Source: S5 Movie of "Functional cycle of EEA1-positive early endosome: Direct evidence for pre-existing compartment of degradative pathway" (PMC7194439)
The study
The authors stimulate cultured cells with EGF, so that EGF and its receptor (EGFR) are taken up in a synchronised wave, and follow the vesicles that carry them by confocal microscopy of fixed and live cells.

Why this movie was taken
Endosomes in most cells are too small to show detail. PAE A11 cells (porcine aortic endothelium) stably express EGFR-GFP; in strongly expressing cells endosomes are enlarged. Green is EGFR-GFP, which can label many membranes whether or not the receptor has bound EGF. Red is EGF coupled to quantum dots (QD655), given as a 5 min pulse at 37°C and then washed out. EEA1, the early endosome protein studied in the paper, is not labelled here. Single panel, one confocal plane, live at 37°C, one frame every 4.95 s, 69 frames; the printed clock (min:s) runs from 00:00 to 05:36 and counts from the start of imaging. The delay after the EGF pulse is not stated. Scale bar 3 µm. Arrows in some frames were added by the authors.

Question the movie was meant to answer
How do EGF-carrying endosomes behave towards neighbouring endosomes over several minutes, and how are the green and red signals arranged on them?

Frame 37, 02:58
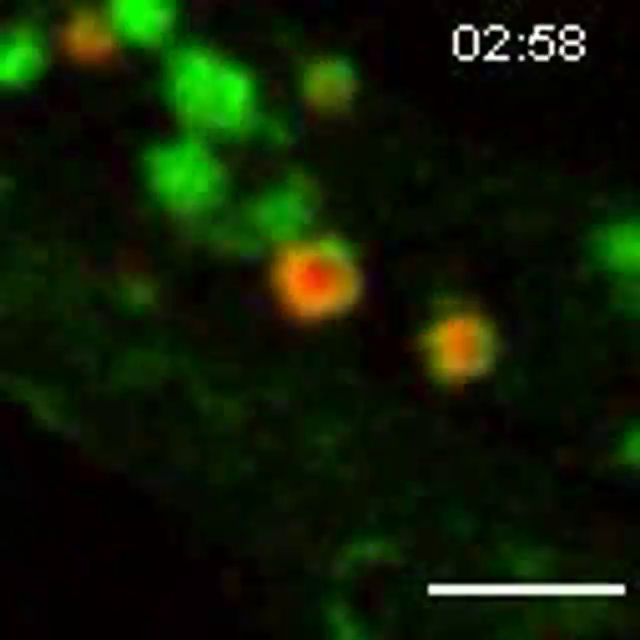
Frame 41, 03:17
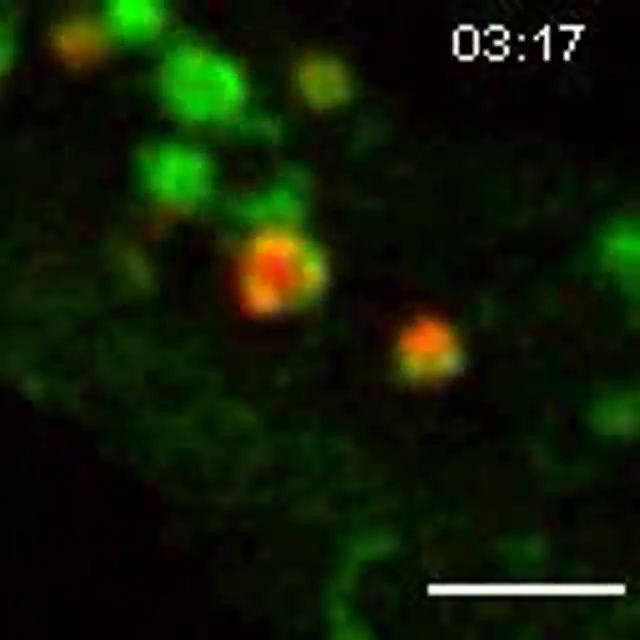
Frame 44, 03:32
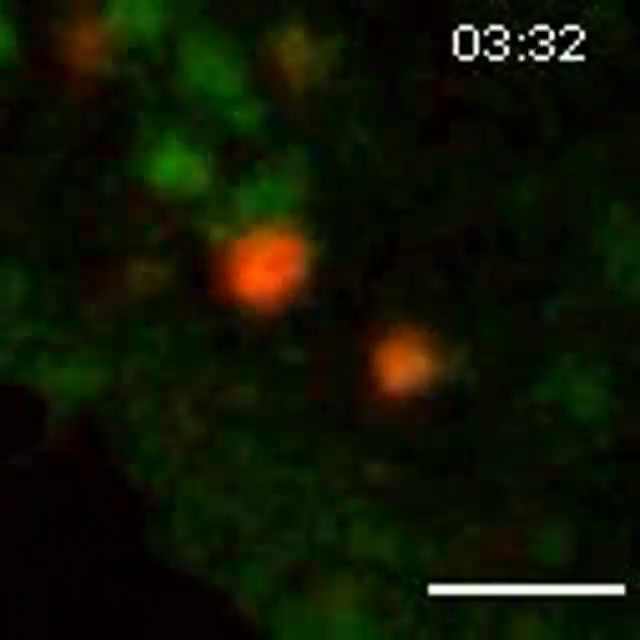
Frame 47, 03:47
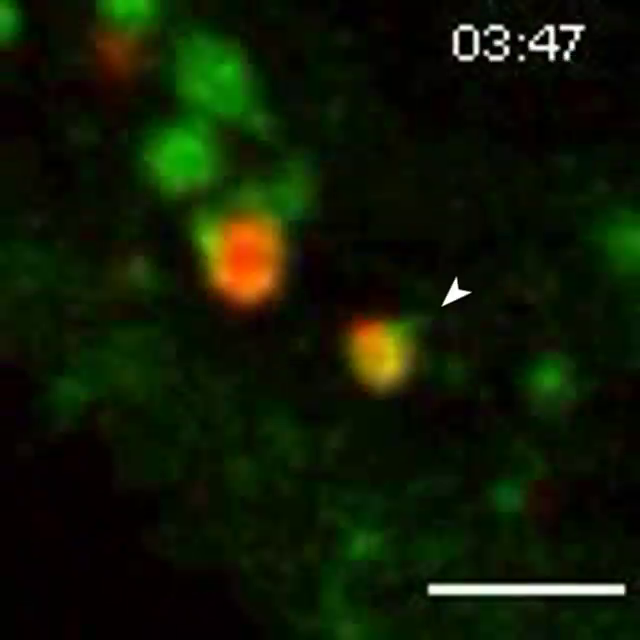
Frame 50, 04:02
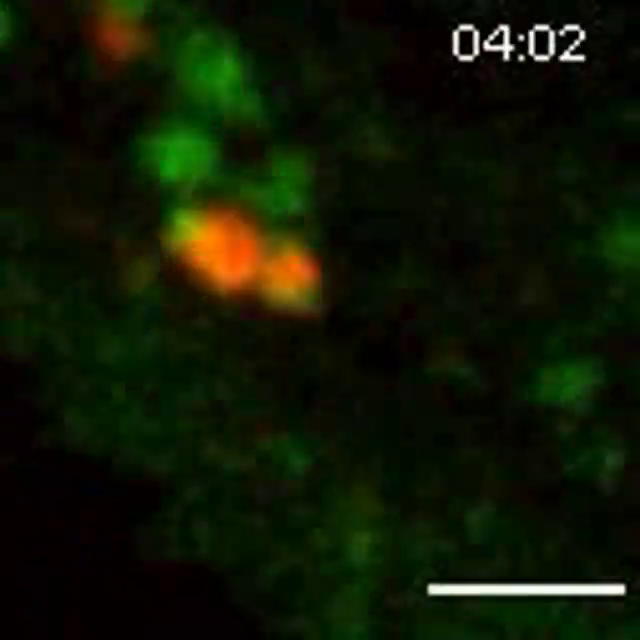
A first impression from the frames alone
An EGFR-bearing process appears, then a strand spans the gap just before the smaller endosome returns and docks. Frames: the smaller endosome tapers at 03:37-03:42 and has a fine EGFR-bearing process at 03:47, which points obliquely away from the large one. By 03:52 a strand without detectable EGF-QD crosses about half a micrometre, and by 03:57 the two touch. The large one scarcely moves. Inference: a receptor-bearing tubule may reach out, catch a partner and be reeled in, which would give recycling-type tubules a role in capture. The strand's origin is unresolved, and the approach may be ordinary motor transport along the same track with the tubule trailing or leading.

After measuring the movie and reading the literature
Receptor-bearing strand appears before two endosomes dock
In one frame of one movie a thin receptor-bearing strand bridges two endosomes that then touch and appear to merge, as the authors already reported and marked with arrows; the added idea that the strand reels the smaller one in is untested and unsupported, because 6 of 7 fast approaches in the movie began with no strand detected.

The mechanism in the finding, that a tubule catches a partner and is reeled in, was not tested here and cannot be from these files: nothing cuts the strand, microtubules are unlabelled, and there is one event. What can be counted speaks against it. Of seven intervals in which the two endosomes closed by more than half a micrometre, six began from a frame with no strand detected.

The observation itself is real. Between 03:47 and 03:57 the smaller EGF-loaded endosome shows a fine EGFR-GFP process, a green strand then crosses the gap, and one frame later the bodies touch. The strand appears in 1 of 37 frames with an open gap. Its weakest point is 59 grey levels; nine control paths in that frame reach 15 at most, and the other 36 frames give 2-18. Red on it is low but slightly above both background and green-only membrane, so it is EGF-poor rather than shown to be EGF-free. The bodies stay joined and round up from about frame 60 to roughly their summed volume; fusion is inferred.

The smaller endosome had closed 0.37 um by frame 47, when no bridge was detected and its process pointed away from the partner. A process on the large endosome in frame 36 led to no approach, and a green tail persists on the far side of the joined pair. In S7, the one other opened movie with this label, a moving pair has a tail with no partner. Motor-driven shuttling of endosomes that carry tubules is enough, though motors were not seen.

Some evidence goes the other way. A single plane every five seconds can miss strands, especially in dim frames. The S7 pair moved back towards its tail side. In the closings into frames 22 and 35 the large body did much of the moving. And the only strand preceded the only lasting docking: the first encounter, about 50 s of near contact, had no strand detected and came apart. A role in docking therefore remains possible, with one encounter each way.

That role is what the authors propose. Their legend says the arrows mark an EGFR-positive tubule between vesicles ready to fuse, and their Discussion describes the failed meeting, the return and the protrusion free of active EGF/EGFR complexes; the arrows sit in frames 47 and 48. Left over is a small correction: the first process points away, and the strand's source is unresolved. The finding is already in the source paper.

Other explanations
1. Tubule captures the partner and reels it in, 8%. For: the strand fills the gap between two steps of about 0.73 um while the large body barely moves. Against: closing began before a strand was detected; 6 of 7 fast closings start without one; no tension readout; n=1.
2. Protrusion helps docking or fusion without pulling (the authors' reading), 15%. For: the first encounter (frames 22-32, about 50 s near contact) had no strand detected beforehand and came apart; the second had one and lasted. Against: one encounter each way; source of the strand unresolved; frame-47 process points away.
3. Unrelated membrane or the green neighbour crossing the gap by chance, 5%. For: tangential course, upper end near that neighbour. Against: it links both bodies and is in no other open-gap frame.
4. Imaging or compression artefact, below 2%. Against: distinct ridge, controls at 15 or below, arrow separate from the strand.

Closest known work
PMC7194439 (opened, the source): the same event, tubule and timing. What is left is a correction (frame-47 process points away; source unresolved) and gap measurements, not a new finding.
PMC9359993 (passages read), nearest outside paper: FERARI-dependent kiss-and-run of Rab5 and Rab11 vesicles on tubular SNX1 sorting endosomes. Same: tubular endosomes as contact sites. Differs: vesicles leave again; no gap-spanning strand before lasting docking in the passages read.
PMC8186482 (passages read): late endocytic organelles joined by tethers of about 25 nm, with recycling tubules on the sides away from the contact. Differs in scale and stage; fits tubules as bystanders.
PMC9845747, PMC8325962 (search listings only): motor-driven endosome movement; a motor adaptor on macropinosome tubules.

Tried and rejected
Ring-based process detector: found the frame-48 strand but missed processes visible in frames 36 and 44-47, so not used to show absence; replaced by the gap-path test, which is blind at gaps of about 0.2 um. The first tracker merged touching bodies; watershed splitting is approximate. S7 threshold tail areas mix tails with blur, so S7 rests on the eye. S7 frame 15 shows a taper towards a neighbour by eye; no strand could be established. Whole-field green falls and fluctuates, consistent with bleaching or focus change, so intensity trends were not read and strand detection may be weaker in dim frames such as 15 and 22. Searches found no report of a tubule reeling in an endosome, but cover only titles and abstracts of open papers.

